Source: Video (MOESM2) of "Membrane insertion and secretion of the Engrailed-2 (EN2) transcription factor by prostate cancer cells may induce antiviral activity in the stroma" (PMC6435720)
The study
The authors examine where the homeodomain transcription factor EN2 is found in cultured human cancer cells, using antibodies and a GFP-tagged EN2, and how it behaves in and around cells.

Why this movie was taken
To follow tagged EN2 in living cells. It most likely shows human prostate adenocarcinoma PC3 cells transiently transfected with a plasmid for EN2 carrying GFP at its N-terminus; GFP-only cells were the control in the study. Green is GFP fluorescence, expected to report GFP-EN2; grey appears to be a transmitted-light image that also shows cells without green signal. Faint red specks are not explained. Confocal time-lapse; the methods give one image every 5 min over 24 h, starting about 24 h after transfection, but no clock is printed and the file may be a shortened or edited version. The first and last frames look different in field or magnification, so more than one clip may be joined. No scale bar.

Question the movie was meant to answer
Where is the green signal in and around the cells, and does its distribution, or the behaviour of the cells, change over time?

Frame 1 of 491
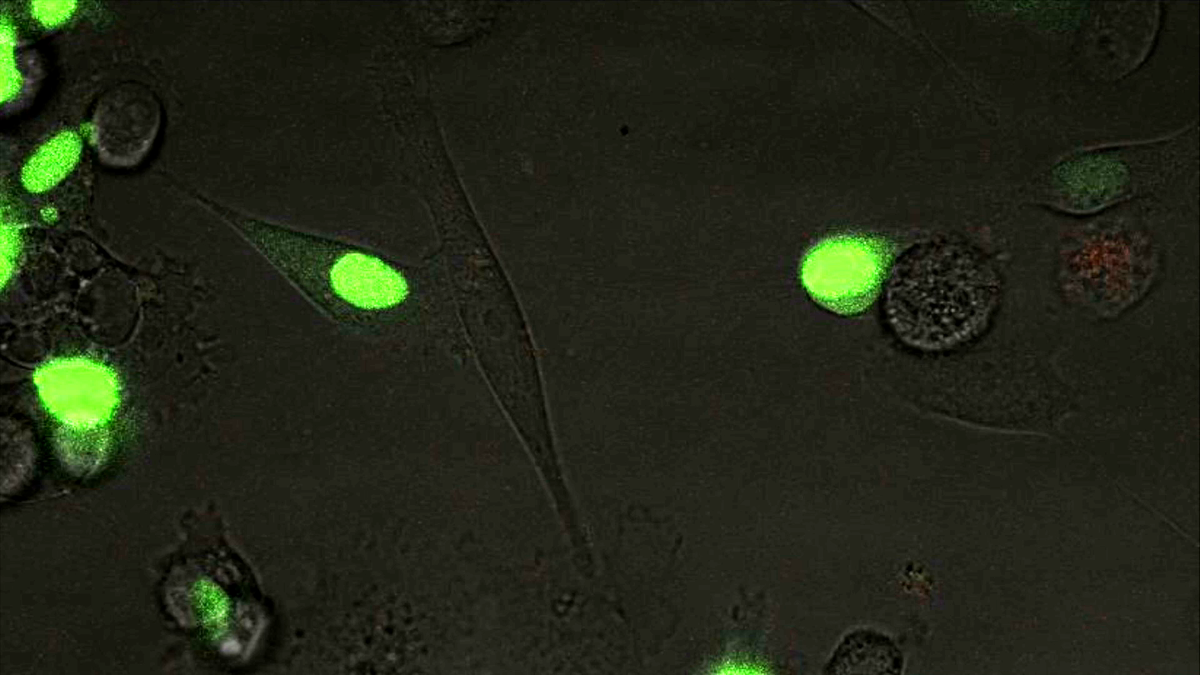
These are probably PC3 prostate cancer cells, adherent and motile, making GFP-EN2 from a transiently transfected plasmid. EN2 is translated in the cytoplasm and imported into the nucleus, where its homeodomain binds DNA. In other systems, Engrailed proteins also shuttle back out, and a fraction is secreted and taken up by neighbours through a penetratin-like stretch of the homeodomain. The movie can therefore test whether tagged EN2 stays nuclear, moves into the cytoplasm or appears in cells that did not make it.

At the start, GFP-EN2 is mainly nuclear. In the spread, tapering cell it fills an oval nucleus, with a much weaker cytoplasmic pool reaching into the process; free GFP would usually spread more evenly between the two. Expression varies, as expected if cells took up different plasmid doses: one cell has only a dim nucleus, while the elongated cell beside the tapering one has no obvious signal. The brightest nuclei are saturated, hiding any internal pattern.

In the close-up, a compact, strongly expressing cell touches, or nearly touches, a round, granular cell without clear signal, a pair in which transfer could be looked for. Several other cells are rounded or ragged, perhaps dividing, loosely attached or dying; one frame cannot tell which.

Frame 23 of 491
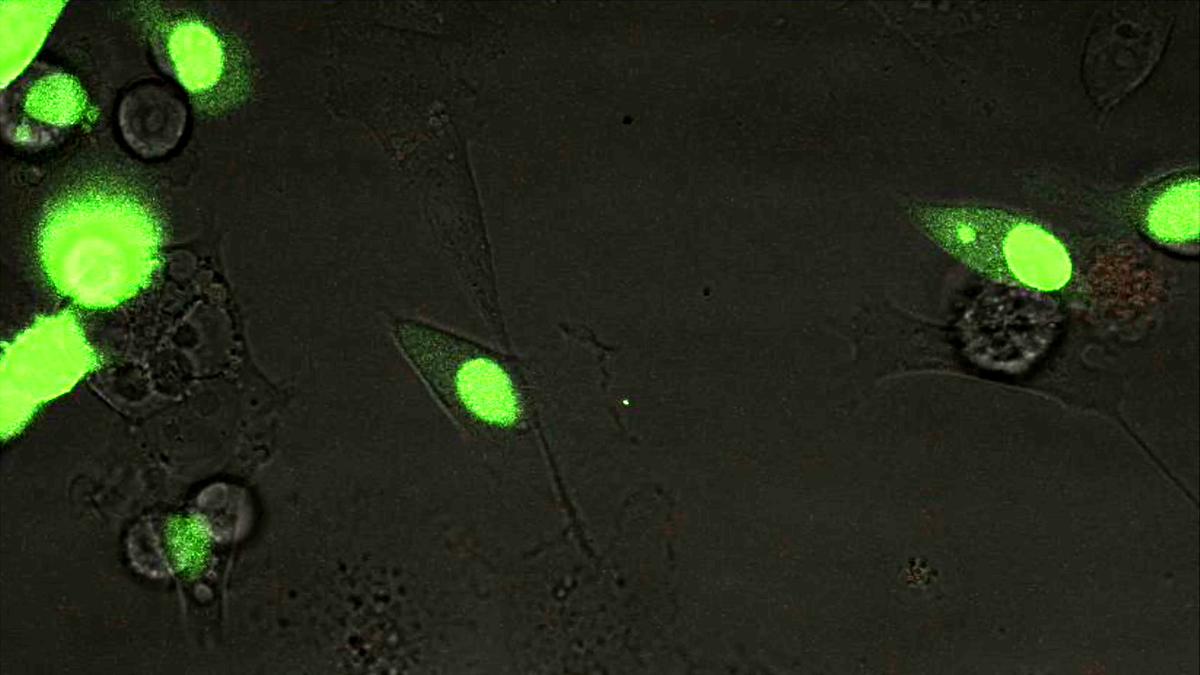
The cells are crawling, and GFP-EN2 stays concentrated in their nuclei as they do. The tapering cell advances nucleus-first toward and along the elongated unlabelled cell, so its long process is a tail. That tail shortens, extends and shortens again, as expected when rear adhesions hold and then release under actomyosin pull. The cytoplasmic pool remains weak throughout, so a large change in cell shape brings no obvious nuclear export.

The compact cell beside the granular one flattens into a spindle, separating its bright nucleus from dimmer cytoplasm. A small bright body behind the nucleus persists from early in the interval; it could be a micronucleus or a GFP-EN2 aggregate. Its granular neighbour gains no clear signal despite lasting contact, nor does the vacuolated cell between two strong expressers, so there is no visible transfer yet, though glare could hide faint uptake.

The weakly labelled cell below now has its signal between two round bodies with outlines of their own. Rounded neighbours pressed against it fit this better than division, because the signal itself stays as one domain.

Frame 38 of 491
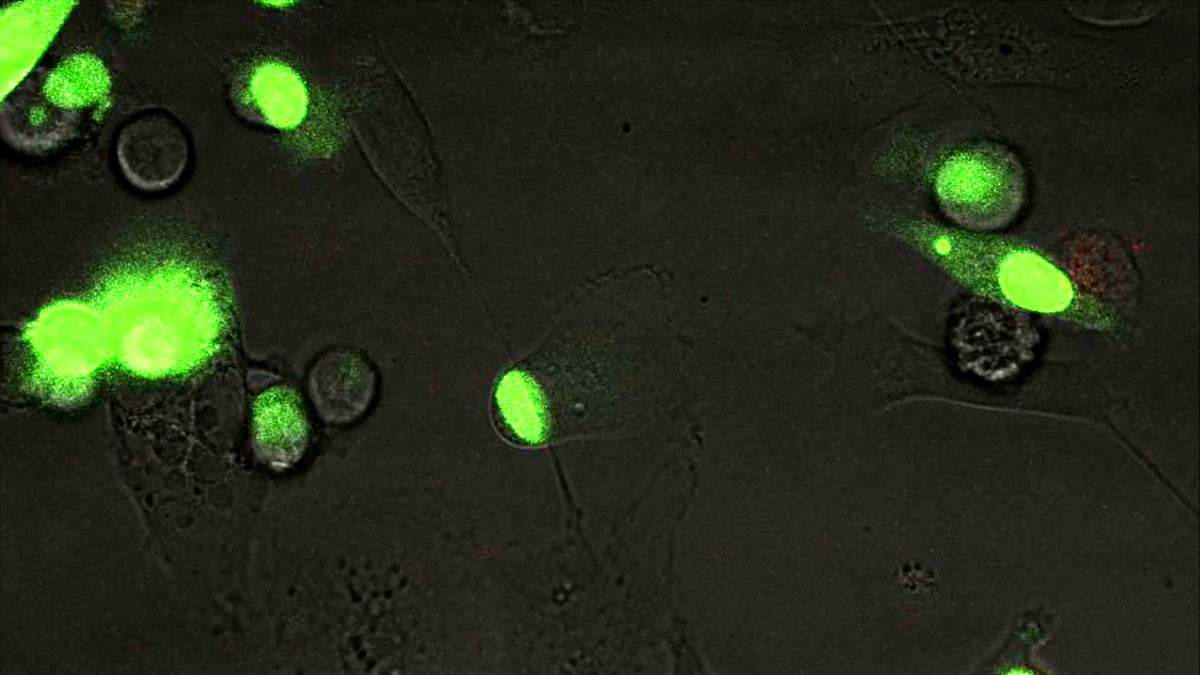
The migrating cells are repolarising, and GFP-EN2 stays nuclear as they do. The tapering cell withdraws its tail and spreads a broad, ruffled lamella on the opposite side, leaving its nucleus against a smooth, rounded rear. This fan shape probably reflects actin pushing at the front and myosin contracting at the back; the weak cytoplasmic GFP-EN2 spreads into the lamella without obvious nuclear loss. My "nucleus-first" reading was probably incomplete: a faint thin edge already lay ahead of the nucleus.

A labelled cell at the far side crawls in and rounds up above the spindle cell. Its signal becomes softer but stays off-centre, so the nucleus may simply have risen out of focus; early mitosis is less certain.

One of the rounded neighbours separates from the weakly labelled cell. It now holds a trace of signal, possibly uptake but equally overlap or glare. Signal also appears outside cells: a small bright particle lies free near the left cluster at frames 26–35 and shifts from image to image, so it is probably a floating labelled fragment; its source is not visible. The granular cell, still touching the spindle, stays unlabelled.

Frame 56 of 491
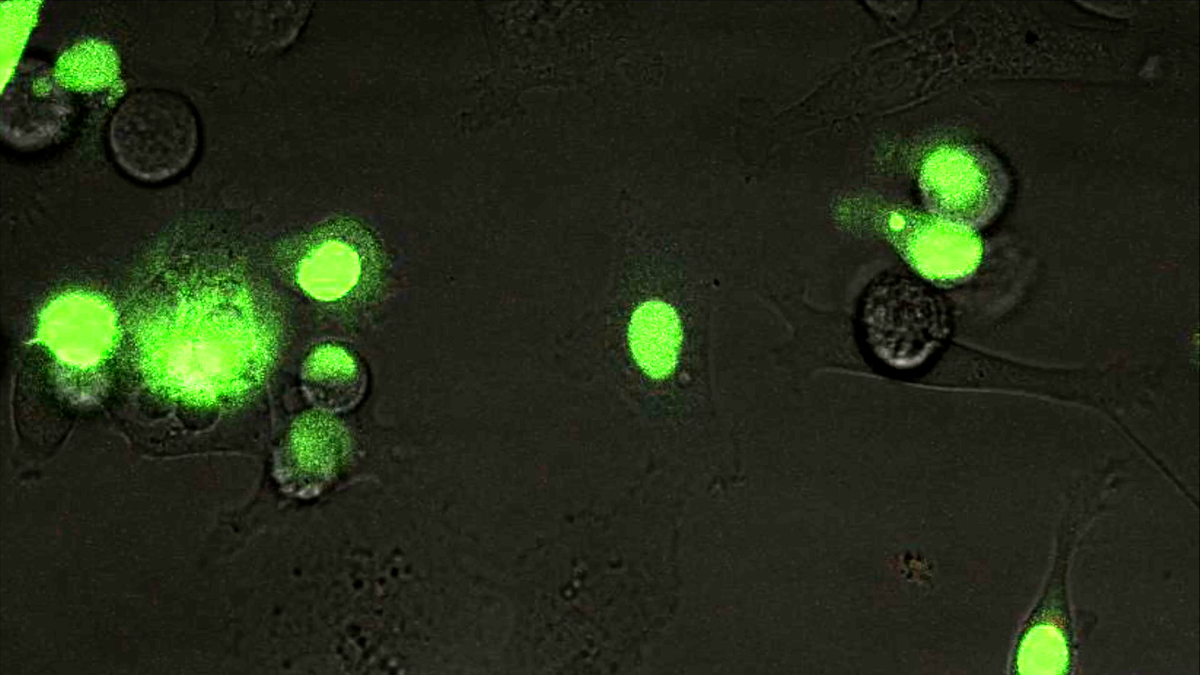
The rounded cell beside the weak expresser is now accumulating GFP-EN2. Its trace of signal brightens steadily into a sharp, off-centre domain, probably an eccentric nucleus. Glare alone no longer explains this. Because it becomes brighter than its neighbour, which does not obviously dim, delayed expression of its own plasmid with nuclear import is likelier than simple transfer, though uptake or a nucleus moving into focus remains possible.

The brightest cell probably flattens: its glare thins into cytoplasmic signal with strands and dark, vacuole-like spaces. Very high expression may exceed nuclear import or retention, or the cell may be stressed. The vacuolated region I called an unlabelled neighbour may belong to this cell.

The fan-shaped cell moves off quickly in the direction of its lamella, losing its tail, then slows and spreads with its nucleus central. The spindle cell abruptly contracts late in the interval; the touching granular cell shifts with it, suggesting adhesion, yet stays unlabelled.

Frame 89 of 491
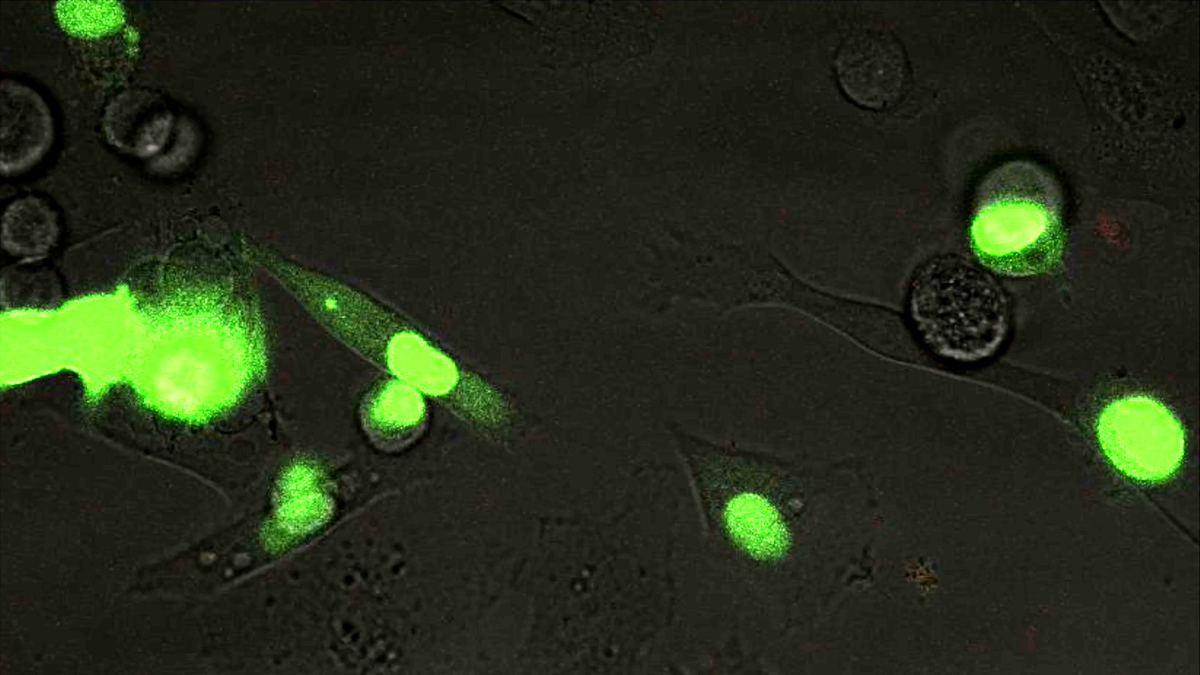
The clearest change in GFP-EN2 compartmentation is in the rounded labelled cell above the spindle cell. Its domain broadens and fades until signal nearly fills the cell by about frame 74. It holds there to 83, then falls about sixfold in one image step, leaving a smooth, pale sphere beside the spindle cell's bright nucleus. Nuclear-envelope breakdown could explain the spreading, making my out-of-focus reading less secure. The abrupt loss suggests GFP-EN2 escaping through a ruptured membrane, but the touching cells also shift in that step, so a focus change or replacement by another cell cannot be excluded.

Elsewhere GFP-EN2 stays nuclear while cells remodel. The spindle cell reverses polarity, sending cytoplasm out the opposite side before retracting abruptly; its small bright body hugs the nuclear tip, favouring a micronucleus or nuclear bleb. In the left cluster, a compact cell elongates. The weak expresser spreads, its signal now split between an oval domain in the flat cell and a rounder body over it: a lobed nucleus or two overlapping cells. The rounded cell that recently switched on keeps brightening, fitting its own expression.

An unlabelled round cell becomes ragged, then two smaller spheres, probably division. The granular cell remains unlabelled.

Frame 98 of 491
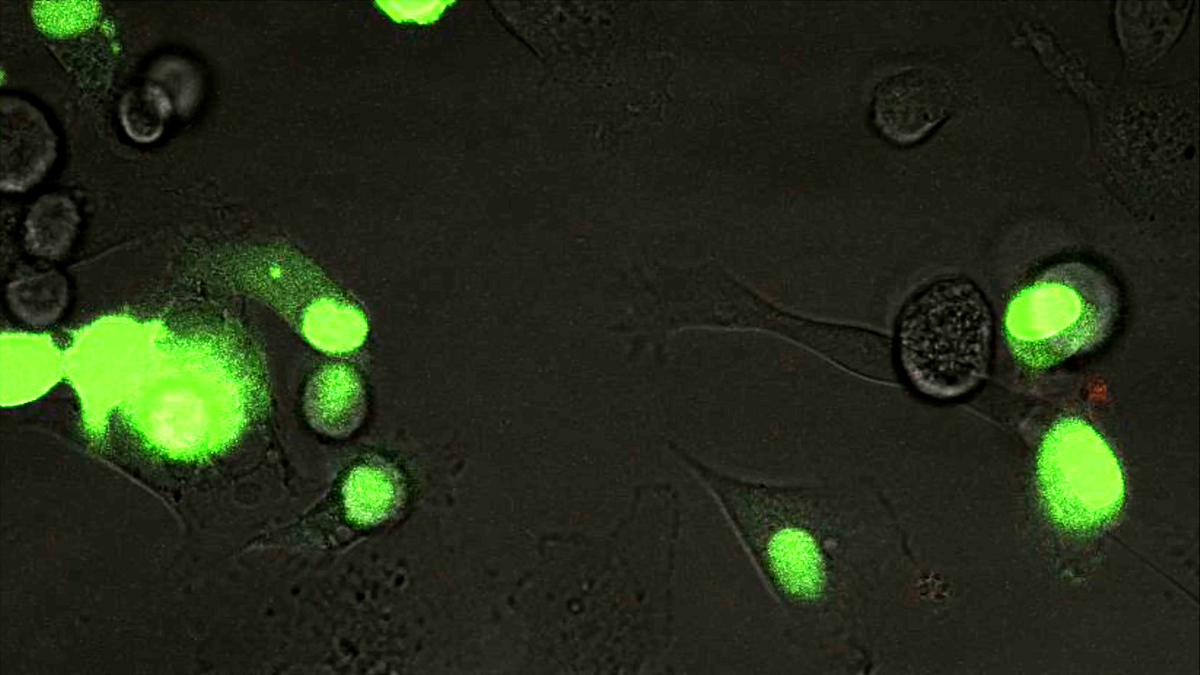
GFP-EN2 stays largely nuclear while several left-cluster cells shift from elongated to retracted shapes. The spindle there first thins the process ahead of its nucleus, then abruptly loses it, leaving the nucleus at a rounded rear and cytoplasm broadened on the other side. This fits adhesion release and actomyosin contraction. Its small bright body lies well away from the nucleus, so in this cell an attached nuclear bleb is unlikely; a micronucleus or aggregate remains possible.

The weak expresser pulls in its long process and its split signal becomes one round domain; a nucleus rounding with its cell, or one cell settling over another, would look the same. The adjacent rounded cell, which I said kept brightening, now has dimmer, more diffuse signal. Focus, less glare from its neighbour or loss of nuclear retention could explain this.

Near the granular cell, the pale sphere that lost its signal swings around the spindle cell's bright nucleus while that cell's labelled cytoplasm briefly frays outward. The sphere keeps a smooth outline and regains no signal. Its loss was therefore not a brief flicker, which fits leakage from a dying cell, though prolonged defocus is not excluded. The granular cell remains unlabelled.

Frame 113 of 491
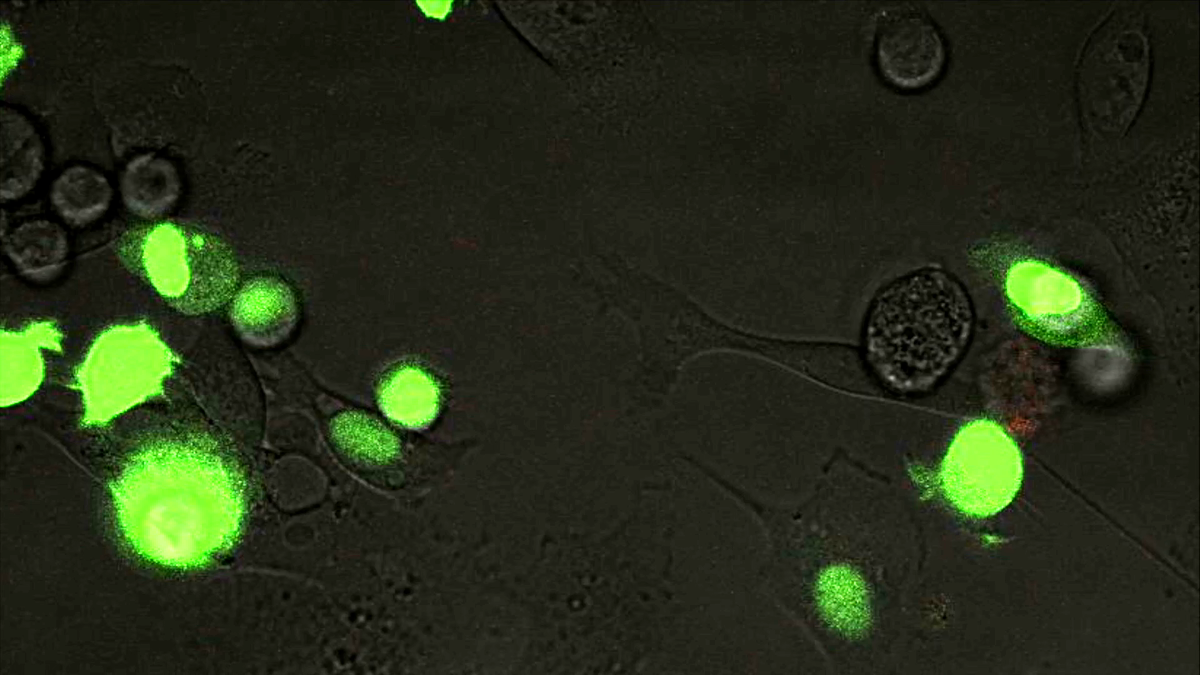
GFP-EN2 stays mainly nuclear while cells separate and change their adhesion. The weak expresser's single domain becomes broader and uneven, then resolves into two: a dim oval nucleus in a flat cell and a brighter, rounded partner that moves off it. A rounded cell lying over a flat one fits best and would also explain the earlier split signal. Division is less certain, because no chromosome plate or furrow is visible and the two differ in brightness and shape.

The strong expresser that entered from the edge, below the granular cell, elongates and then quickly rounds, leaving labelled fragments behind, probably cytoplasm caught in retraction fibres rather than secreted EN2. Above it, the former spindle cell stretches out and the pale sphere sits apart at its end, confirming two cells. In the left cluster, the two strong expressers part abruptly, exposing an unlabelled flat cell between them.

In the other spindle, now compact, the small bright body returns beside a bean-shaped nucleus, so it moves independently. The rounded neighbour's domain sharpens again, making lasting nuclear loss unlikely there. The granular cell remains unlabelled.

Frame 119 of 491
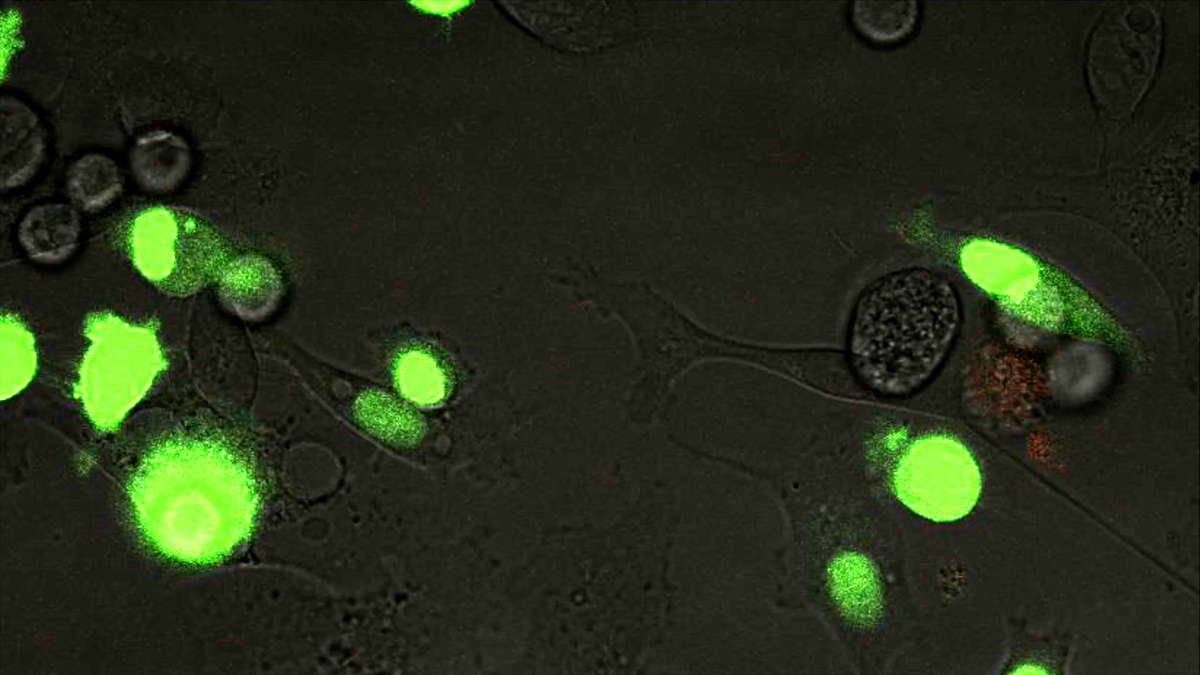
GFP-EN2 remains mostly nuclear while several rounded cells begin to spread again. Beside the dim oval nucleus, the brighter partner changes from an almost uniformly bright sphere to a sharp nucleus ringed by weak cytoplasm and a thin ruffled margin, so re-adhesion shows that its nuclear compartment is intact. The labelled cell near the granular one lengthens at both ends, with its nucleus offset from dim cytoplasm; the pale round body keeps its own outline, further supporting a separate cell.

The round strong expresser moves away from the red-flecked, ragged body, possibly a dying cell, and a red-flecked piece stays behind. Its lower labelled fragment disappears, probably withdrawn, while the upper fringe condenses and then fans out like a new protrusion; neither suggests secretion. The other rounded cell's domain softens again, favouring focus changes. The granular cell remains unlabelled.

Each image has been shown about three times throughout this sequence, so movements I called abrupt happened within one image step whose true length is not printed.

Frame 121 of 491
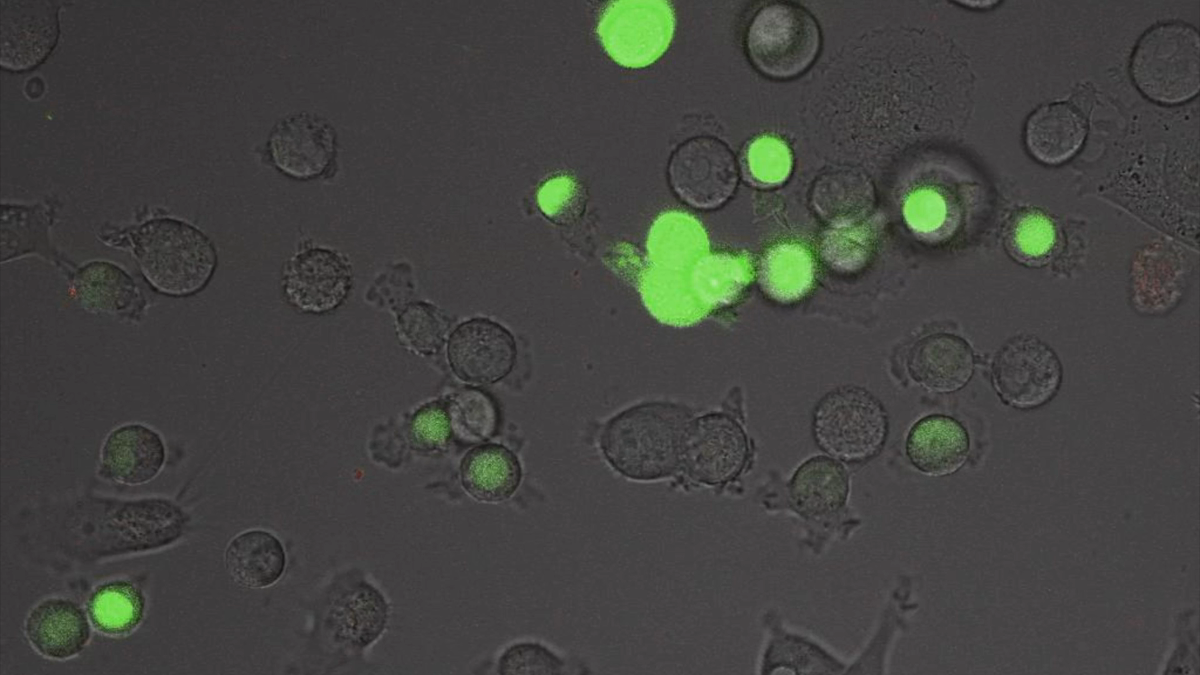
This is a cut to another field, so the rounding and weaker signal are not a response of the cells followed so far. The earlier cells do not change before the cut, and the granular cell ends its sequence still without clear GFP-EN2. Labelled nuclei also look smaller here, so magnification may be lower and sizes should not be compared across the cut.

The new population is mostly spherical, with few spread cells. Many of the spheres carry small ruffled skirts or blebs, which would fit cells beginning to attach and spread, although detachment or stress could look similar. The direction of change will show which.

Expression again varies widely. Several cells hold a compact, sharply bounded domain that is off-centre in a larger unlabelled or dim body, most clearly in the half-filled cell beside the bright cluster. This favours nuclear GFP-EN2 over free GFP. A bright domain also lies over the largest round cell, but it may belong to an overlapping neighbour. In dim spheres the signal is more diffuse, and thin cytoplasm around the nucleus makes compartments hard to separate. The bright cluster is saturated, but its unlabelled and faint neighbours offer a new place to look for transfer.

